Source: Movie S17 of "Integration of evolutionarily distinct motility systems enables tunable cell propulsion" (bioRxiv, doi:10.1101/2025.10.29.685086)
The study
The authors image and track single cells of this surface-moving bacterium, which has two motility systems: gliding (A-motility, using focal-adhesion complexes) and twitching (S-motility, using type IV pili). They vary extracellular calcium and compare strains with one or both systems.

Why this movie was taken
It accompanies counts of adhesion clusters per cell at different CaCl₂ concentrations. The cells are A⁺S⁺ (both systems intact) and express AglZ-YFP, a fluorescent fusion to a cytoplasmic protein of the gliding machinery; bright spots are AglZ clusters, and clusters that stay fixed relative to the surface are taken as adhesion sites. Pili are not labelled. Six greyscale panels, labelled 0, 0.4, 0.7 mM (top) and 0.9, 2, 4 mM (bottom). Imaging is probably TIRF in a chitosan-coated microfluidic chamber, where CaCl₂ was raised stepwise in the same channel; whether panels show the same field is not stated. Printed clock 0 to 996 s; about 4 s per frame. No scale bar visible.

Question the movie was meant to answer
Does extracellular calcium affect AglZ-YFP clusters and cell movement in cells with both motility systems, and if so how?

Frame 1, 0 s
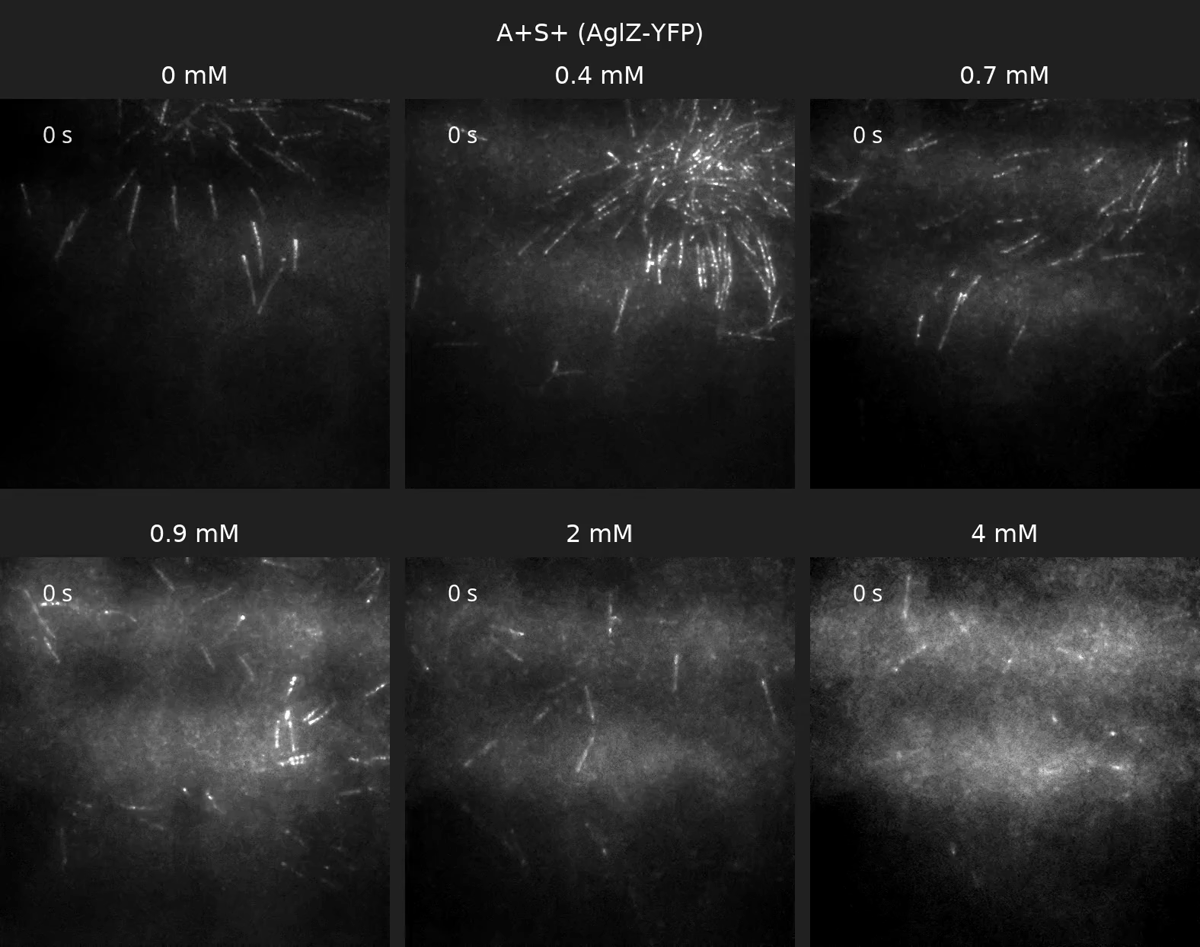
Each rod is a single Myxococcus xanthus cell that can move in two ways. In gliding, AglZ helps assemble Agl–Glt complexes near the leading pole. Other work shows that these complexes engage the substrate through the envelope and stay fixed while the proton-driven motor pushes the cell past them, so they shift toward the rear relative to the cell. In twitching, unlabelled polar pili extend, attach and retract. Calcium could plausibly act on the surface proteins of either system, such as the pilus-tip protein PilY1 or the gliding adhesin CglB. The experiment asks whether it changes adhesion clusters, movement, or both.

At the start, cells carry AglZ clusters even without added calcium. At 0.4 mM, a dense, radially splayed group has many cells with several spots along their length, while 0.7 and 0.9 mM show more dispersed cells, some brightly beaded. At 2 mM the rods are sparser and dimmer, and at 4 mM few full outlines remain, mostly short streaks and isolated spots. That could mean fewer clusters or cells lying less flat within the thin illuminated layer, but bleaching and contrast scaling against the bright background could contribute. One frame cannot show which clusters are anchored or which cells move.

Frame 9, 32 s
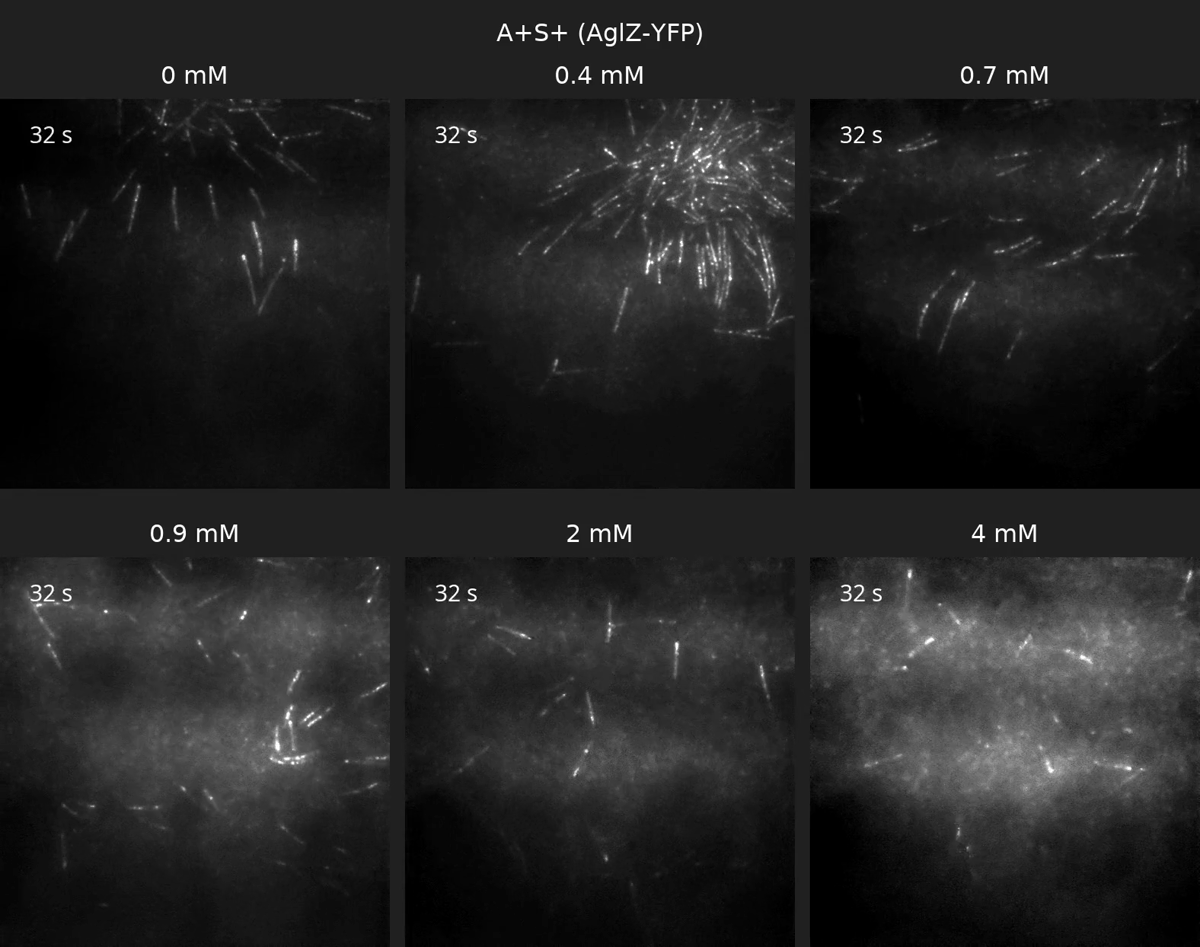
Cells at 0.7 mM calcium and above are already creeping along their own axes, whereas those at 0 mM hold still although they too carry AglZ clusters. Having clusters therefore does not by itself mean that a cell is being propelled. Over these 32 s, several rods at 2 and 4 mM shift by about a quarter to a third of a body length, and rods at 0.7 and 0.9 mM shift slightly less. One beaded cell at the base of the 0.9 mM group extends past its neighbours. At 0.4 mM the splayed group keeps its form, but a beaded pair at its edge inches outward. Neighbours move in different directions, so bulk flow or stage drift cannot explain it.

At 2 and 4 mM, AglZ stands out more clearly as bright spots, often near a pole, which weakens the earlier suggestion of fewer clusters at 4 mM. AglZ may be assembling, or the cells may be settling closer to the surface, but image noise also falls as the spots sharpen. Both pili and gliding complexes could produce these small displacements.

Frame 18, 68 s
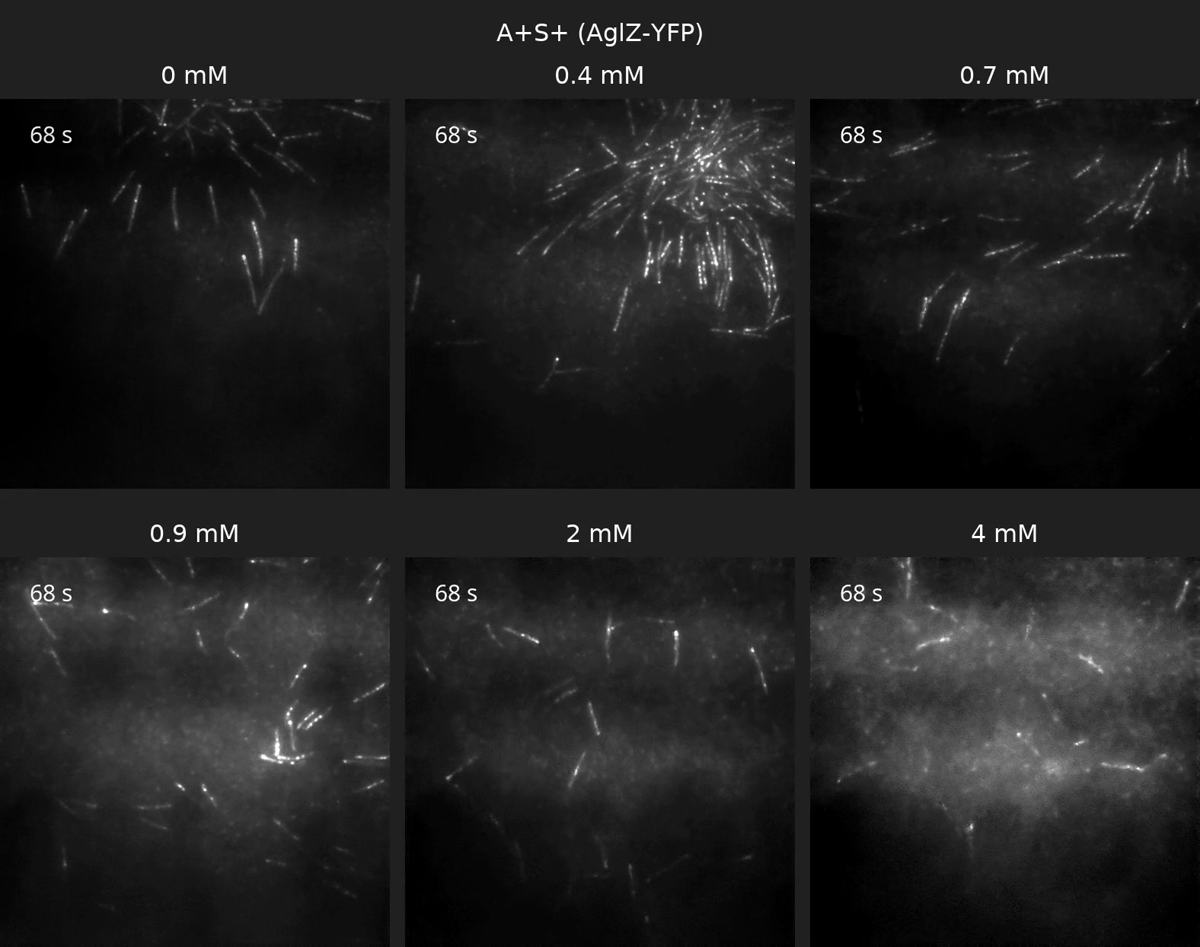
Calcium separates cells that are actually moving from cells that merely carry AglZ clusters. At 0 mM, rods hold their positions over these 36 s, and most of the 0.4 mM group stays in place despite its many clusters. At 0.7 and 2 mM many rods keep sliding, and the cell at the base of the 0.9 mM group creeps outward. At 4 mM one rod covers roughly a body length.

Another 4 mM rod slides about a quarter of its length while one bright AglZ spot inside it keeps its place relative to the surface. That is how an anchored gliding complex should look: the cell is driven forward and the adhesion shifts rearward only in the cell's own frame. One more 4 mM rod loses bright AglZ at one end while the opposite end brightens and edges forward. Other work shows that AglZ switches poles when M. xanthus reverses, so this is probably a reversal, though tilting out of the thin illuminated layer could also dim one end.

Calcium may be letting surface adhesins or pili grip productively, with AglZ clusters assembling regardless. Local crowding differs between panels, so this remains provisional.

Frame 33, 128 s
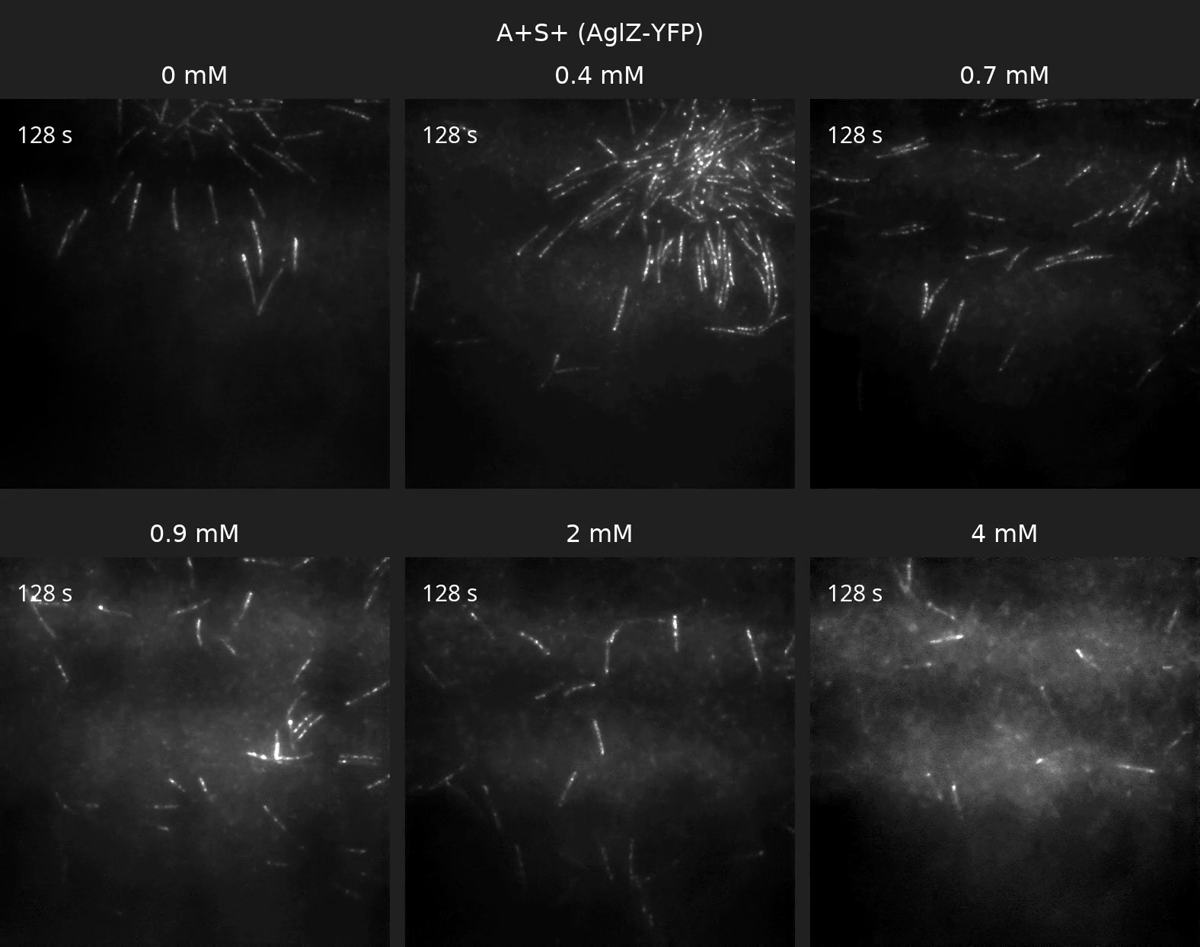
Movement continues throughout at 0.7 mM calcium and above, while rods at 0 mM stay put despite their AglZ clusters. At 0.4 mM the group looks static, yet its beaded edge pair creeps steadily outward. Several rods at 0.7 and 2 mM shift by part of a body length.

Anchored AglZ clusters can now be recognised. The cell at the base of the 0.9 mM group advances by about a third of a length while several spots behind its front stay at fixed places on the surface, although neighbours overlap it at one of them. The sliding 4 mM rod still carries its stationary spot as its body passes over it. In both cells gliding complexes probably bear load.

Other 4 mM cells show a different pattern. One short rod travels about a body length or more with bright AglZ at its front. Another edges one way, gathers AglZ at its rear pole by about 96 s, then creeps back with that pole leading. Signal and direction change together, so this is probably a true reversal; tilting alone would not explain it. In other work, MglA switches poles and redirects both motility systems, so leading-pole AglZ marks polarity, not which engine pulls.

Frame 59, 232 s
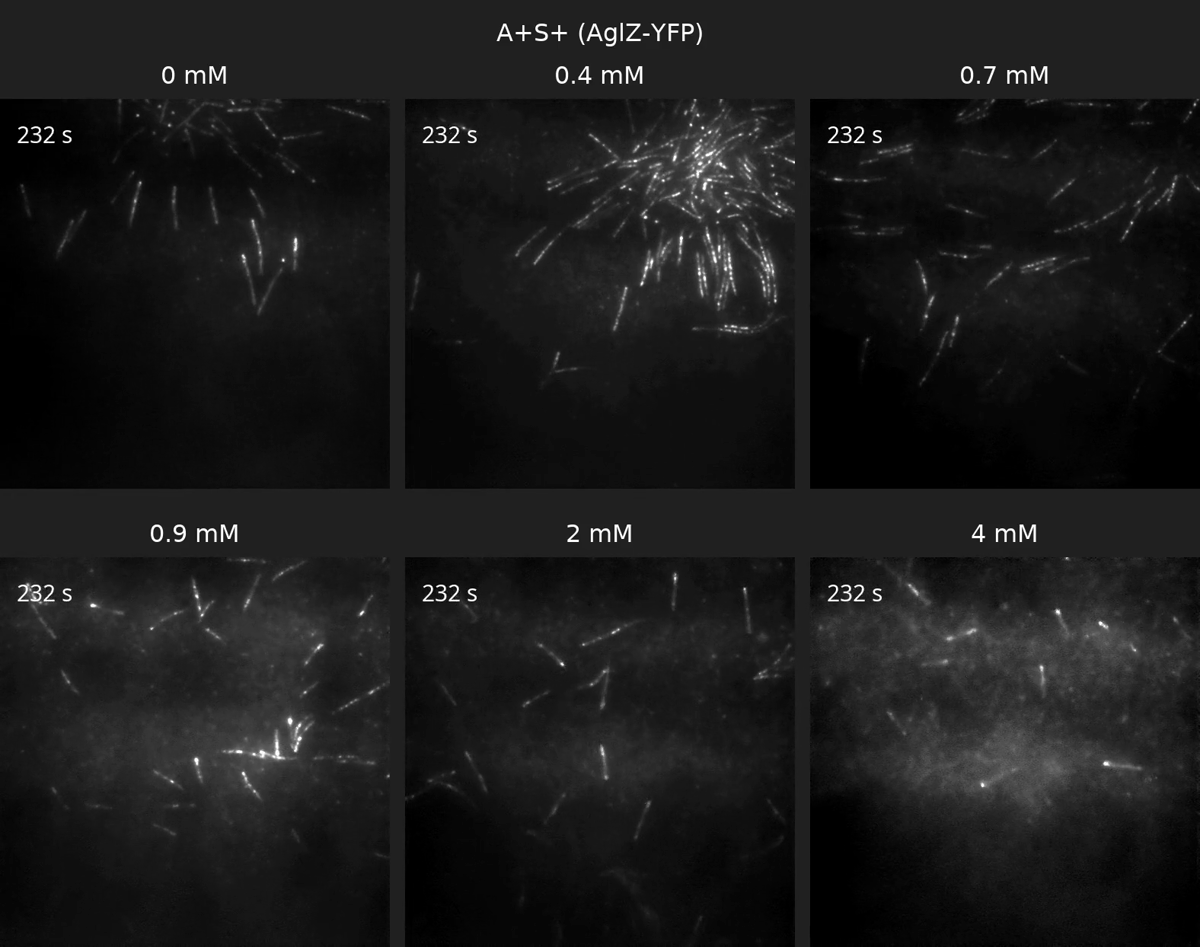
Cells at 4 mM calcium travel with AglZ concentrated at the leading pole, and at least one of them reverses. The rod that had been sliding over a fixed AglZ spot stops near 160 s as that spot reaches its trailing end. Bright AglZ then builds at this end, and the rod sets off the other way with it in front. An adhesion site left at the rear may thus sit where the new leading pole assembles, although the frames cannot show whether the same molecules are reused. Another rod advances steadily by about one and a half body lengths, its bright pole in front throughout, and two side-by-side rods also move bright pole first.

Polar AglZ that travels with a cell cannot count as an anchored adhesion. Most of these rods show few other bright spots, whereas the heavily beaded 0.4 mM cells only creep at the group's edge and the 0 mM cells remain in place. Cluster number therefore does not predict movement here.

At 2 mM many rods travel around a body length, 0.7 mM neighbours separate, and the 0.9 mM basal cell advances over half a length past AglZ spots that stay fixed. Calcium probably improves traction, perhaps partly through pili, with gliding complexes engaged in some cells.

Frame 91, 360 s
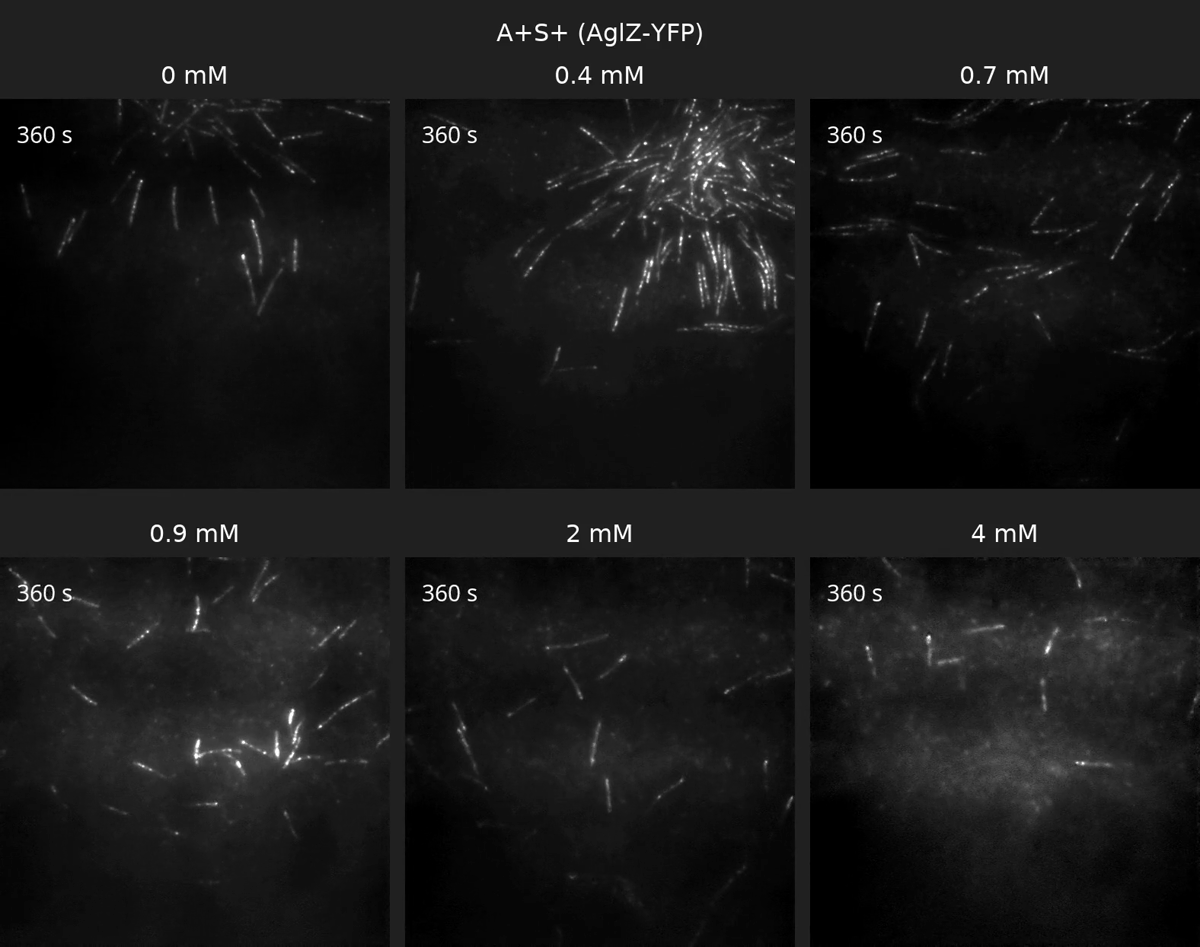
Cells at 4 mM are both travelling and repolarizing. One rod covers about two of its visible lengths in a fairly steady run, and another advances most of a length with bright AglZ in front. A third advances bright pole first, then turns near 275 s, backs up, swings round and becomes brighter at its new front, probably another reversal.

A fourth rod sits still with AglZ at one pole until about 290 s. Its opposite pole then brightens while the old pole fades: the two are about equal at 320 s and the new pole is clearly brighter by 340 s, as the rod moves off that way by about a third of its length. During the handover the brighter pole briefly trails. Because one pole gains as the other loses and the direction follows, relocation of AglZ in a reversal fits better than bleaching or tilt.

At 2 mM, several rods travel a length or more, and at 0.7 mM cells redistribute widely. The 0.4 mM group holds, but its outer rods and a beaded pair keep sliding outward slowly. Cells at 0 mM stay put. Calcium probably supports traction, with the balance between the two engines still open.

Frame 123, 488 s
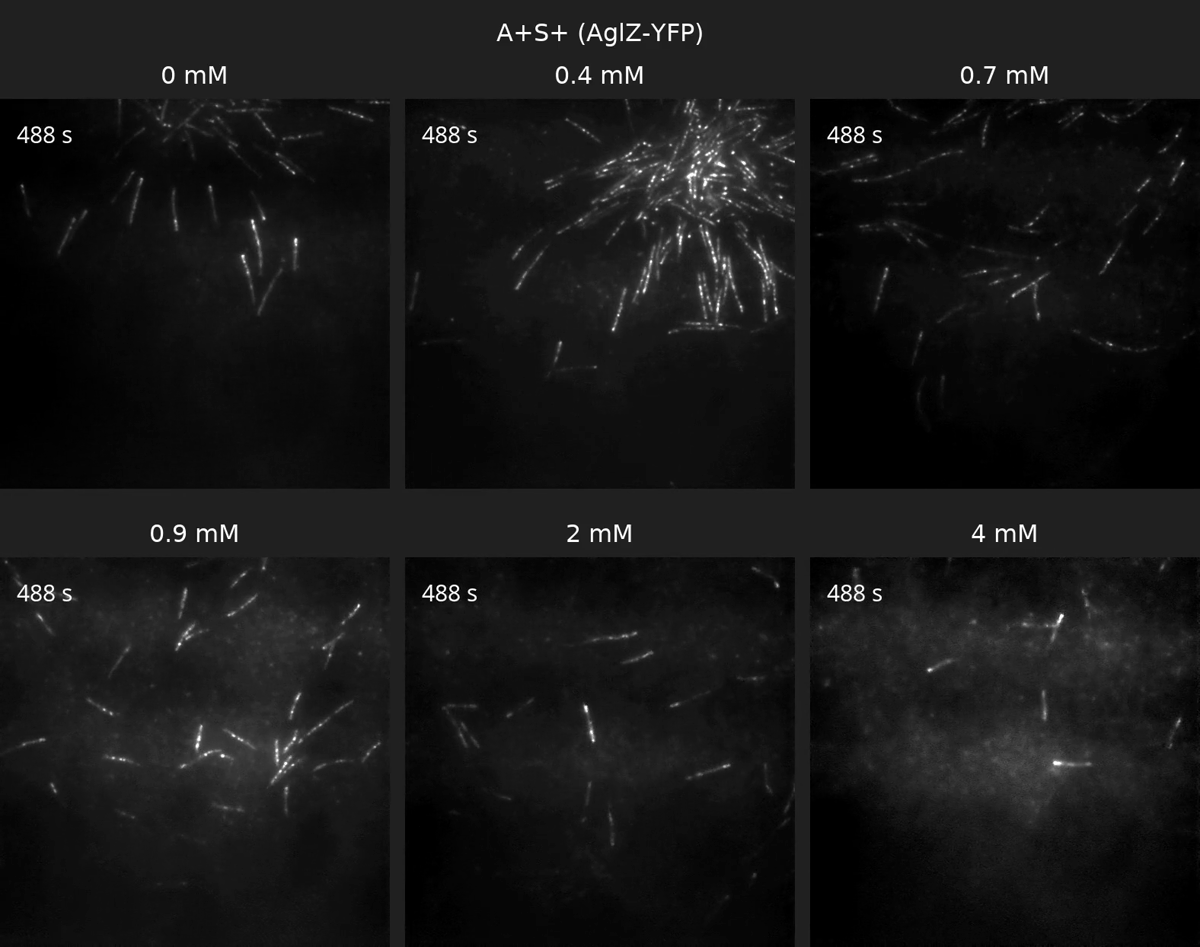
Lack of calcium seems to limit propulsion rather than the ability to polarize. At 0 mM, one rod gathers AglZ at a single pole from about 440 s yet does not shift; in other stationary rods one pole brightens while the rest of the cell stays steady, so refocusing of the whole field is not the cause.

At 4 mM, polarized cells travel: two rods advance a length or more with bright AglZ in front until they leave view. The rod that had swung round creeps on for a while. By about 404 s its opposite pole is bright, and the cell then moves back with that pole leading. AglZ thus relocates around the turnaround, before the return is obvious, and this is its second turn in about 130 s. One more rod covers about a length without a strong front spot, so a bright pole is not required for travel.

At 0.7–2 mM, cells keep redistributing. At 0.4 mM, the beaded pair slides about a third of a length and one outer rod about half, so motion there is slow rather than absent. Pili, anchored complexes or both could supply the traction.

